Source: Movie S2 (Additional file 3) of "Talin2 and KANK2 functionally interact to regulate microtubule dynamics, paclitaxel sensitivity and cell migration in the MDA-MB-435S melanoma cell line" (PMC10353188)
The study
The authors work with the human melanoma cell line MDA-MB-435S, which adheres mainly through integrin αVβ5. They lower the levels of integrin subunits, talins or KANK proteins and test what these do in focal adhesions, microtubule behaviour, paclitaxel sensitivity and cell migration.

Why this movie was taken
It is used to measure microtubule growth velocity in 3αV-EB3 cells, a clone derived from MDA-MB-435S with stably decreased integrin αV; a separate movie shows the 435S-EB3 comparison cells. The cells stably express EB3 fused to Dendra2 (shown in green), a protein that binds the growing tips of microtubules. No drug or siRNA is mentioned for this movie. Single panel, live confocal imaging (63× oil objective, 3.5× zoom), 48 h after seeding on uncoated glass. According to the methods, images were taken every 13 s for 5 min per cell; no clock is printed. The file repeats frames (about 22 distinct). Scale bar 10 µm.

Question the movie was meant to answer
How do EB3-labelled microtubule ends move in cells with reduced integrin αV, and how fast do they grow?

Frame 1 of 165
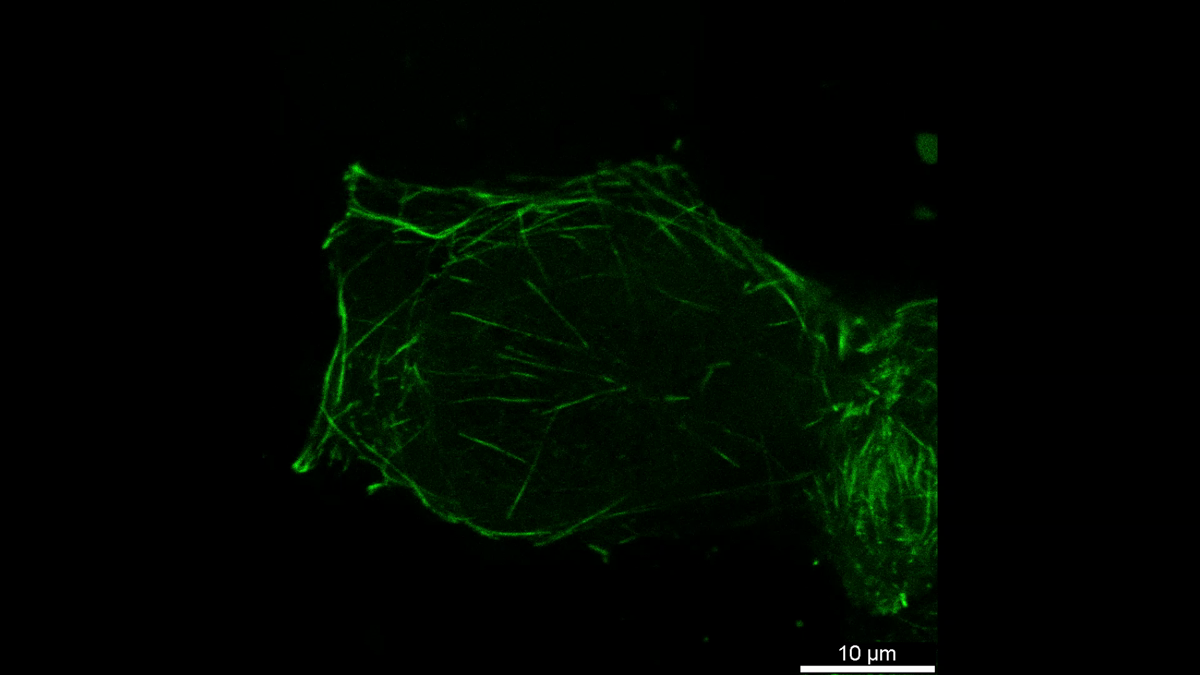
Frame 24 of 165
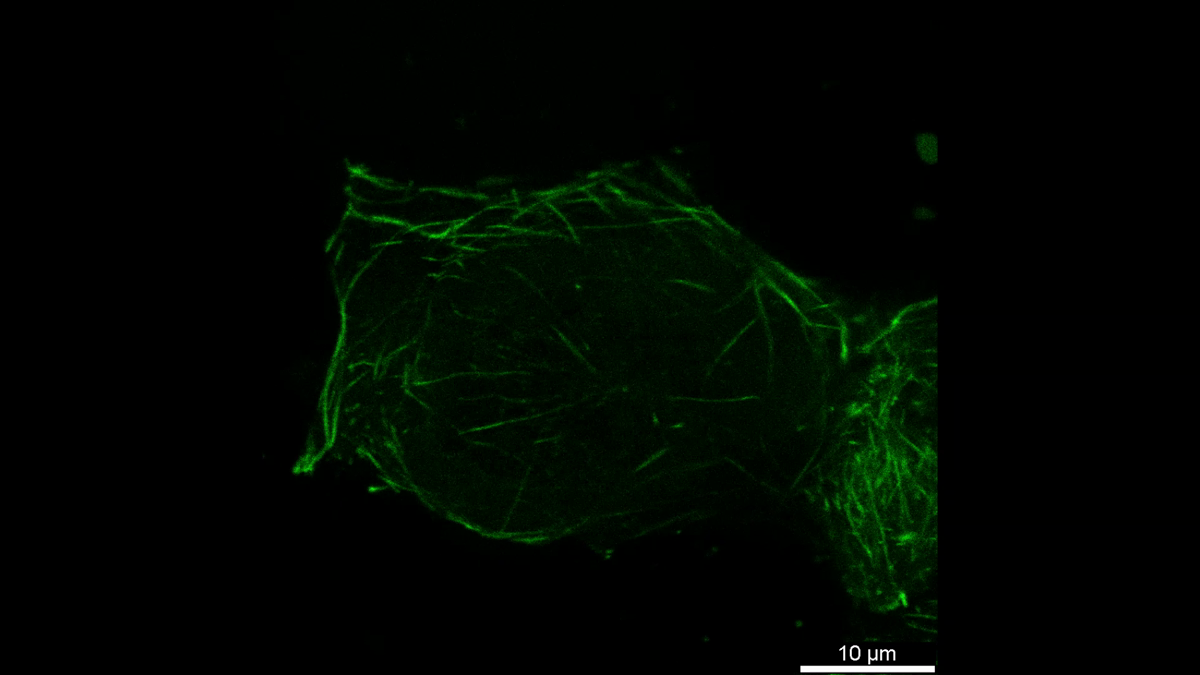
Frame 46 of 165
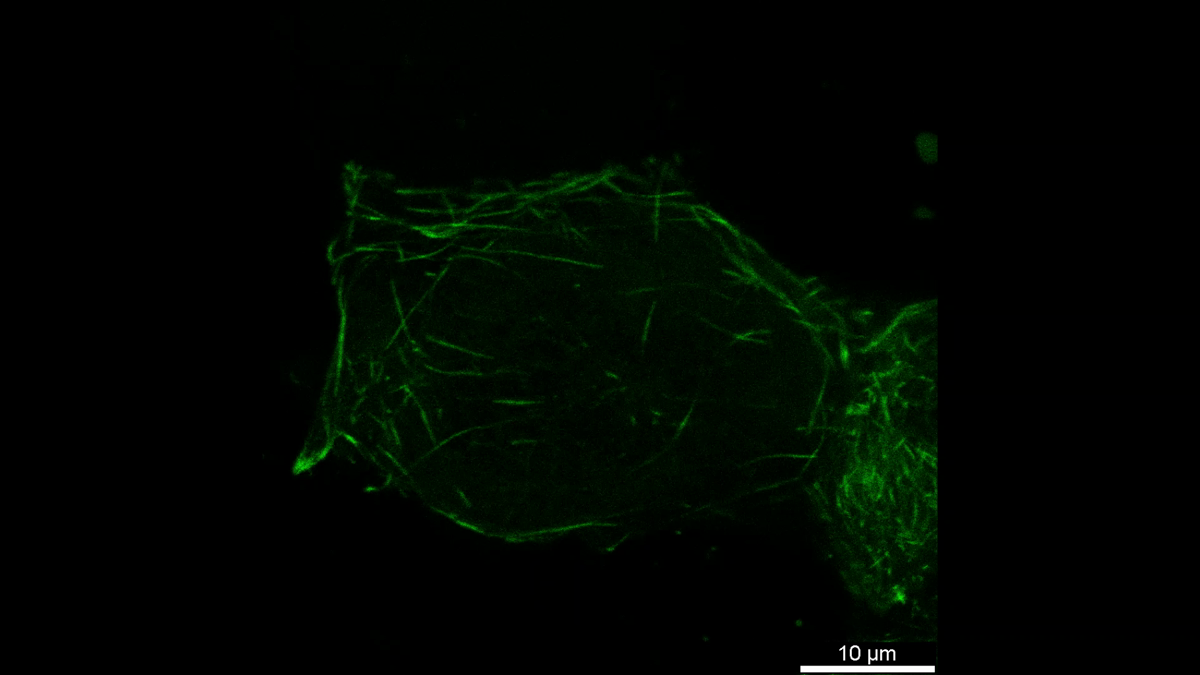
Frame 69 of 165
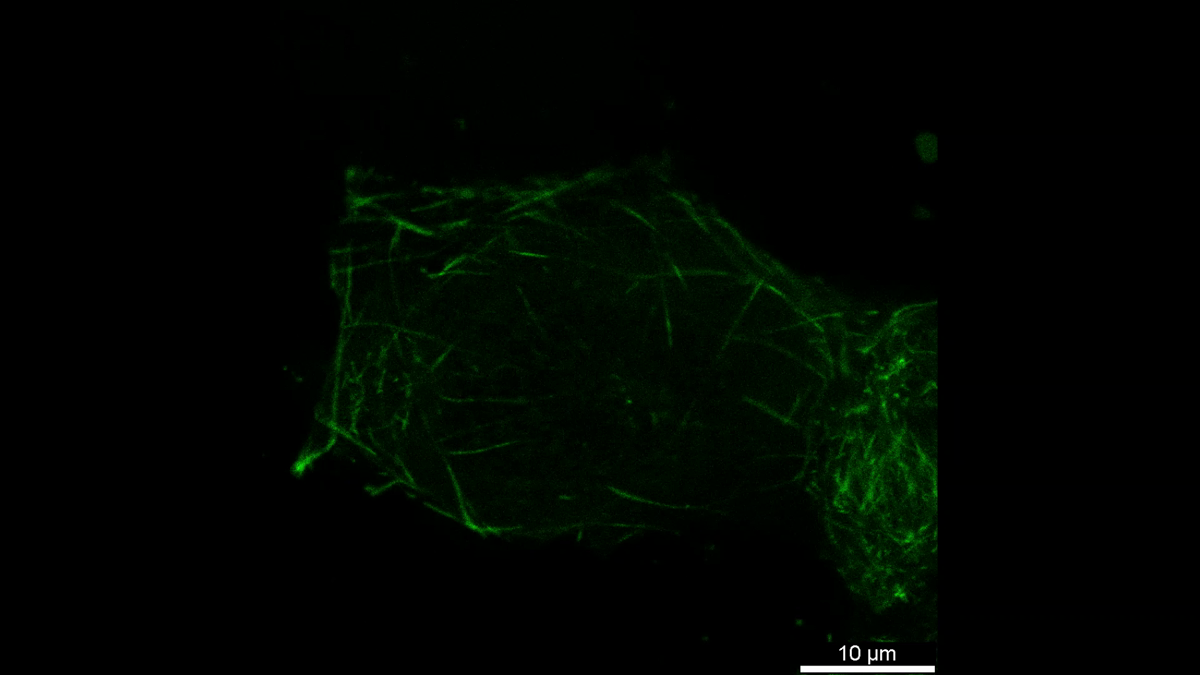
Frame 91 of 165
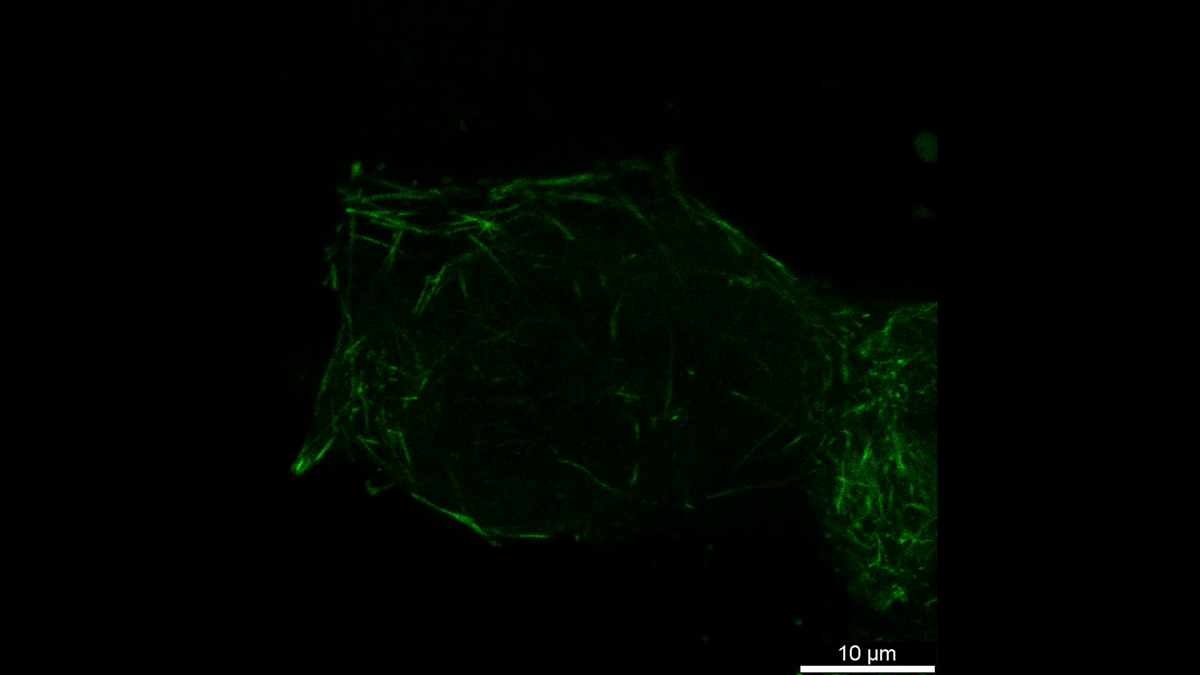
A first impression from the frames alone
A fixed EB3-positive spot that filaments repeatedly meet or leave, away from the central hub. Seen: a short EB3 stub stays within about 1 µm of one place in nearly every image from about frame 10 to 86, while filaments around it turn over. A long diagonal filament reaches it at frame 1, a kinked filament starts there around frames 32-41, crossing filaments pass close by at 46-69, and the pair of parallel streaks grows from beside it at 86-91. Known: microtubules can be anchored, nucleated or rescued away from the centrosome. Inference: this may be a local anchoring, rescue or nucleation site that contributes to the non-radial growth. A physical ridge such as the nuclear border, where filaments bend through the focal plane, could also give a fixed bright stub. The notes mention only a paused tip here at one moment.

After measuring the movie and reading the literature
Fixed microtubule-marker spot beside a dark round body
In one of six filmed melanoma cells, a short streak of the microtubule-tip marker EB3 stayed in one place for about 100 seconds beside a small dark round area that nearby filaments curved around; what the area is, and whether microtubules start there, is untested.

What could not be tested comes first: the movie has no vesicle or minus-end marker and no z-stack, and 13 s between images does not allow tips to be linked, so the cause of the spot is open.

The spot itself is real. EB3 normally marks growing microtubule ends, yet a stub about 0.5-0.8 µm long stays within about 0.4 µm in 9 of 9 images (about 104 s), until other filaments overlap it. In the cell interior outside the upper bundle it is the most persistent point: its minimum over 11 images is 0.86, against 0.47 for the next point and at most 0.09 after random shifts. Drift is about a pixel.

Directly above it is a round dark void about 1 µm across, near one position for about three minutes. Filaments at n9-n10 bend round it. I infer a vesicle or vacuole. Two results weaken this: the stub shifts about 5 px while the void stays put, and dark spots of similar contrast occur in other cells, mostly as gaps between filaments.

Filaments said to start here can be read otherwise. The kinked filament's upper end shifts past the void between n4 and n7. The parallel streaks follow a band that already linked the upper bundle with the rim at n7-n11; the leading end then advances. Neither of these two events needs a start at the spot, but a new start at n11-n12 is not excluded.

Counting filament ends gave a mixed answer. A position next to the spot has the highest count on the map, with the stub's own ends included, but 6 of 27 positions with similar filament coverage equal or exceed the spot. The measure also failed to find the hub (7-9 ends, against 20 at the spot), so it decides nothing about nucleation.

Weaker fixed EB3 spots or stubs occur in 3 of 5 other movies, including parental and control-siRNA cells, so nothing links the spot to integrin αV loss. The void with bending filaments was seen in 1 of 6 cells.

The passages of the paper I read report growth velocity only, and Fig. 5A marks one tip elsewhere in this cell; the image of Fig. S8 is unopened. The nearest paper opened describes transient pinning points where microtubules bend. Golgi hot spots and EB3 condensates are also known. What is left as new is a single longer-lasting case beside a dark void. An EB3-Dendra2 aggregate remains a real rival.

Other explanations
1. Anchoring, rescue or nucleation site (the reader's inference), about 17%. The test it needs, clustering of track starts, could not be run at 13 s. The proxy, ends of EB3 filaments, was mixed. For: at the chosen centre the count within 1 µm is in the top 0.4% of all positions, and a grid point about 6 px away, (432,270), has the highest count on the map (32, next 31 near (378,360)). These counts include the stub's own ends. Against: 6 of 27 positions with similar filament coverage equal or exceed it (41 of 116 at 1.5 µm). With the stub removed, 21 ends remain in 13 images at 1.5 µm; the matched median, nothing removed, is 38. The positive control failed: near the hub the best positions gave only 7-9 ends in 6 images, against 20 at the spot. The proxy therefore neither supports nor excludes nucleation.
2. EB3-Dendra2 aggregate or condensate, or material on the void's surface, about 20%. For: small, bright, fixed; a similar round spot in S6. Against: elongated, changes shape, seems continuous with a filament at n1-n3 and n9-n10.
3. Tilted microtubule at the nuclear edge with no role for the void, about 8%. No z-stack to test it.
4. Chance crossings, drift or repeated frames: rejected.

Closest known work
Nearest opened: PMC4790857 (passages). In LLC-PK1 cells microtubules bend at transient stationary pinning points, typically lasting 20-40 s and occasionally 1 min; it also says they can buckle against obstacles. Same: a fixed point with bending. Differs: marked lattice and dynein-driven bends, shorter lifetime, no void in the passages read. Left as new: one EB3 stub fixed for about 100 s at the edge of a dark round area, a single case.
PMC4639703 (passages): review of Golgi-derived microtubules with nucleation hot spots after nocodazole washout; there new growth was tested directly.
PMC9239687 (passages): reconstituted CAMSAP2 foci that nucleate microtubules; no such marker here.
PMC12661437 (passages): EB3 condensates in vitro and in cells; bears on rival 2.
PMC4074188 (abstract only): Cep192 and non-centrosomal microtubules.
No search hit described an EB3 stub fixed on a vesicle rim.

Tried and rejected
Chance overlap: rejected by random shifts. Drift and repeated frames: too small, or allowed for. Excess of filament ends: mixed result, and its hub control failed, so not used as evidence either way. Persistence with 3-5 px tolerance: unusable, because the ranking is filled by the upper bundle. Kymographs for growth direction: too coarse at 13 s. Persistence as something rare across cells: not supported, since S1 has 85 points above 0.4, with strong lattice labelling. Specific to integrin αV loss: not supported, as weaker fixed spots occur in parental and control cells and only one 3αV cell was analysed.

